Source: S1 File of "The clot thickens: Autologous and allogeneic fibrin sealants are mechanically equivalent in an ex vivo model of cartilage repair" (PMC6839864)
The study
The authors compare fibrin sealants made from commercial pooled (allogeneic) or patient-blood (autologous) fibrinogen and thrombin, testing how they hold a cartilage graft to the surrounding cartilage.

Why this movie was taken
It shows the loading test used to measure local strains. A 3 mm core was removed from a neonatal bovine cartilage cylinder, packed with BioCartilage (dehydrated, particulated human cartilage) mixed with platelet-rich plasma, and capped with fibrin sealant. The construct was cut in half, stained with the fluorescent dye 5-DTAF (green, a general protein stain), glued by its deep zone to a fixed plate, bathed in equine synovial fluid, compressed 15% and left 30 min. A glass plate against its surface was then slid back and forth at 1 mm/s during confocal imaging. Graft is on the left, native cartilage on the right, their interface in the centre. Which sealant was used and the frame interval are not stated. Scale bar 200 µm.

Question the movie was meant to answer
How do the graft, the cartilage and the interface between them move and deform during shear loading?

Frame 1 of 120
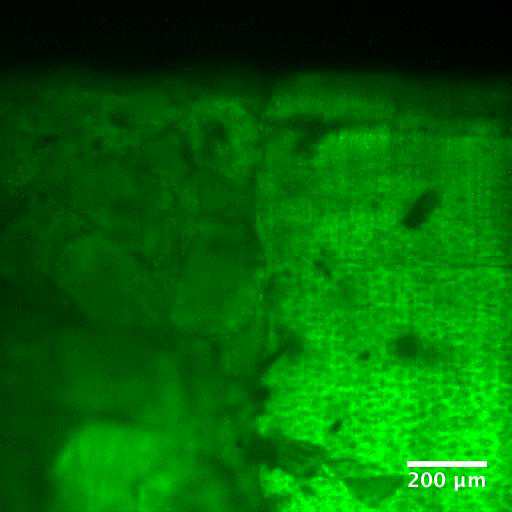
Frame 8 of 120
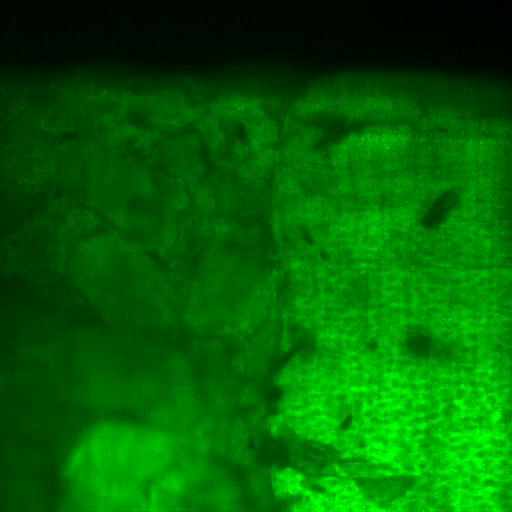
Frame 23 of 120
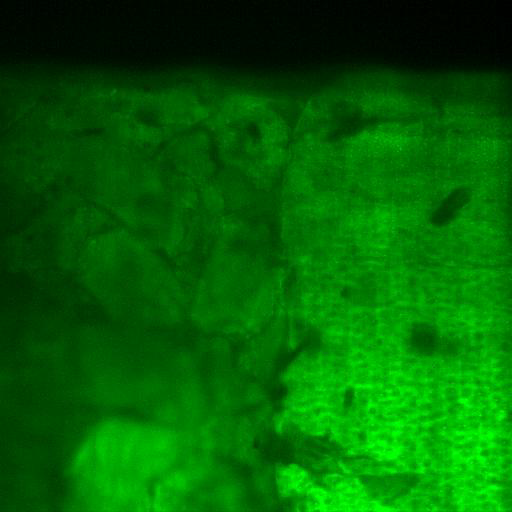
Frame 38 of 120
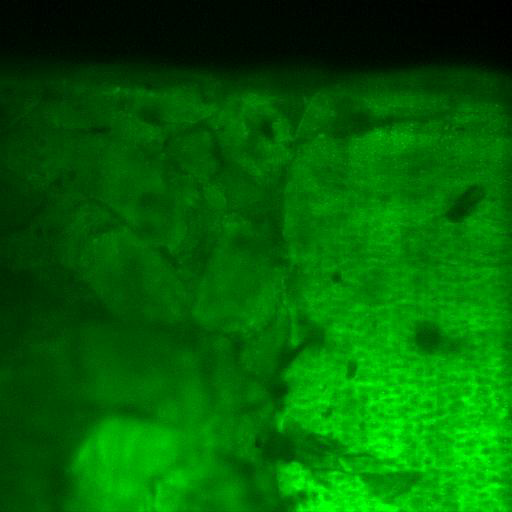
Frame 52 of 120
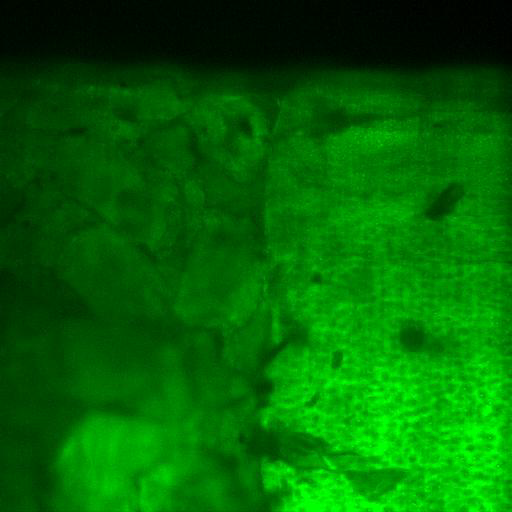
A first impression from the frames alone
Pit drift occurs during the native-side hold and is almost absent in the graft-side hold. In frames 1-8 the void moves about 26 µm, yet the elongated pit's depth offset hardly changes. From frame 14 to 45 the void moves only about 14 µm sideways, yet this pit drifts about 130 µm and its neighbour about 105 µm toward the surface. In the opposite hold, frames 75-103, both drift less than about 5 µm; their partial return came during the preceding stroke. The pits therefore do not simply follow lateral displacement. Inference: during the native-side hold the tissue keeps moving out of plane, perhaps by axial relaxation and sideways bulging of the cut face, or by glass tilt. A truly stationary glass and tissue would not easily produce this, so something is still moving during that hold.

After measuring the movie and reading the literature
Drifting dark pits look like loose debris
Three dark spots in one movie slide about 30 to 120 µm over cartilage that barely moves beneath them, so they are most likely loose particles in the fluid over its cut face and not a sign of the cartilage creeping or bulging; what drives them was not tested.

Three limits first. There is one movie with one full cycle, no z-stack, and no record of plate position or force. So the height of the pits and the cause of their motion could not be tested.

The drift is real. In the native-side plateau (frames 14-45) the elongated pit A moves 121 µm and its neighbour B 107 µm toward the surface relative to local tissue, which itself moves 14-17 µm in depth. A third pit, C, moves 81 µm in frames 25-45. All three return partly in the next stroke and then change depth by only 3, 5 and 10 µm in the graft-side plateau, while sliding 14-21 µm sideways. Two details of the first report are off: B already moves 25 µm in frames 1-8, and the pits are not fully still in the second plateau.

The pits are unlikely to be cartilage. Channels cut by a moving focal plane should bring a new cell pattern with them. With larger patches the pattern persists between frames in 5 of 5 places on A's path and 47 of 47 beside it, 3 of 3 and 30 of 36 for B, and 33 of 33 beside C. With smaller patches it still holds for A and C, but B passes in only 2 of 5 and 25 of 47. So the test is strong for two pits and weaker for the third. The pits also move at different rates and directions, and A turns. The cut face looks down at the objective through synovial fluid, so loose particles there would look like this. That location is inferred.

The first reader was right that something keeps moving. Streaks just above the surface run at 6.0-6.6 px per frame through both plateaus, with opposite signs, and reverse near frames 46 and 106. They are probably the plate or something riding on it, so the plateaus would be slip and not a hold. The Methods mention no hold. If the streaks move at 1 mm/s, the first plateau lasts about half a second, short for creep.

Against a simple drag story, the plate seems to slide in the second plateau too, yet the pits nearly stop and drift the opposite way. Lodging or direction-dependent flow may explain this; neither was tested. Tissue also shifts about 10-17 µm in depth and back; tilt is possible.

The paper's text, all its figures and supplements do not mention the pits. The nearest opened paper with such a stage glues the tissue to the plate. The practical lesson is small: do not use these pits as tissue markers.

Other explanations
1. Out-of-plane tissue motion through slanted channels (first reader): would replace the cell pattern and move pits according to channel slant; pattern persists for A and C, less surely for B. About 0.05; small z motion cannot be excluded without z-stacks.
2. Axial creep or glass tilt carrying the pits: tissue shifts 10-17 µm toward the glass in the first plateau and 9-10 µm back in the second, several times too little for A and B. About 0.03 for the pits. Tilt of a sliding plate or rig for the small shift itself: about 0.5, untested.
3. Debris moved by squeeze, recoil or fluid leaving tissue, or lodged during the second plateau: still loose debris; fits B's fast start and slow decay and the stall. About 0.3 as driver.
4. Tracking or display artefact: motion is visible by eye and no repeated or spliced frames appear. About 0.01.

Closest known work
Nearest: PMC6839864 (source, opened), same set-up; reports interface strain, not pits or flow. PMC13648577 (opened, passages): cartilage sheared on the same kind of stage on an inverted confocal, but glued to the shear plate so no slip; no debris in the passages read. PMC12185574 (opened, passages): sliding of bathed cartilage on glass builds hydrodynamic pressure at contact edges; faster, curved contact, no particle imaging. PMC11368899 (abstract only): fibrin sealants in tension, lap shear and friction. Left as new: only a description of debris over the cut face in this one file; that fluid moves loose particles is established knowledge.

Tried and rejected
Updating-template tracking lost A; replaced by blob centroids. A check stopped with an error after A and B; rerun as a check. Before frame 21 C lies over a dark tissue edge, so its a check track there (and its 275 to 151 µm figure from the last report) was dropped. Slanted channels tested by pattern persistence. Some chained and direct patch shifts disagree (e.g. y 300, x 330), so local tissue values carry a few µm of error. Rows 5-30 gave only fixed pattern. A stationary-glass hold does not fit the streaks. Whether pits bias the paper's strain maps was not tested.

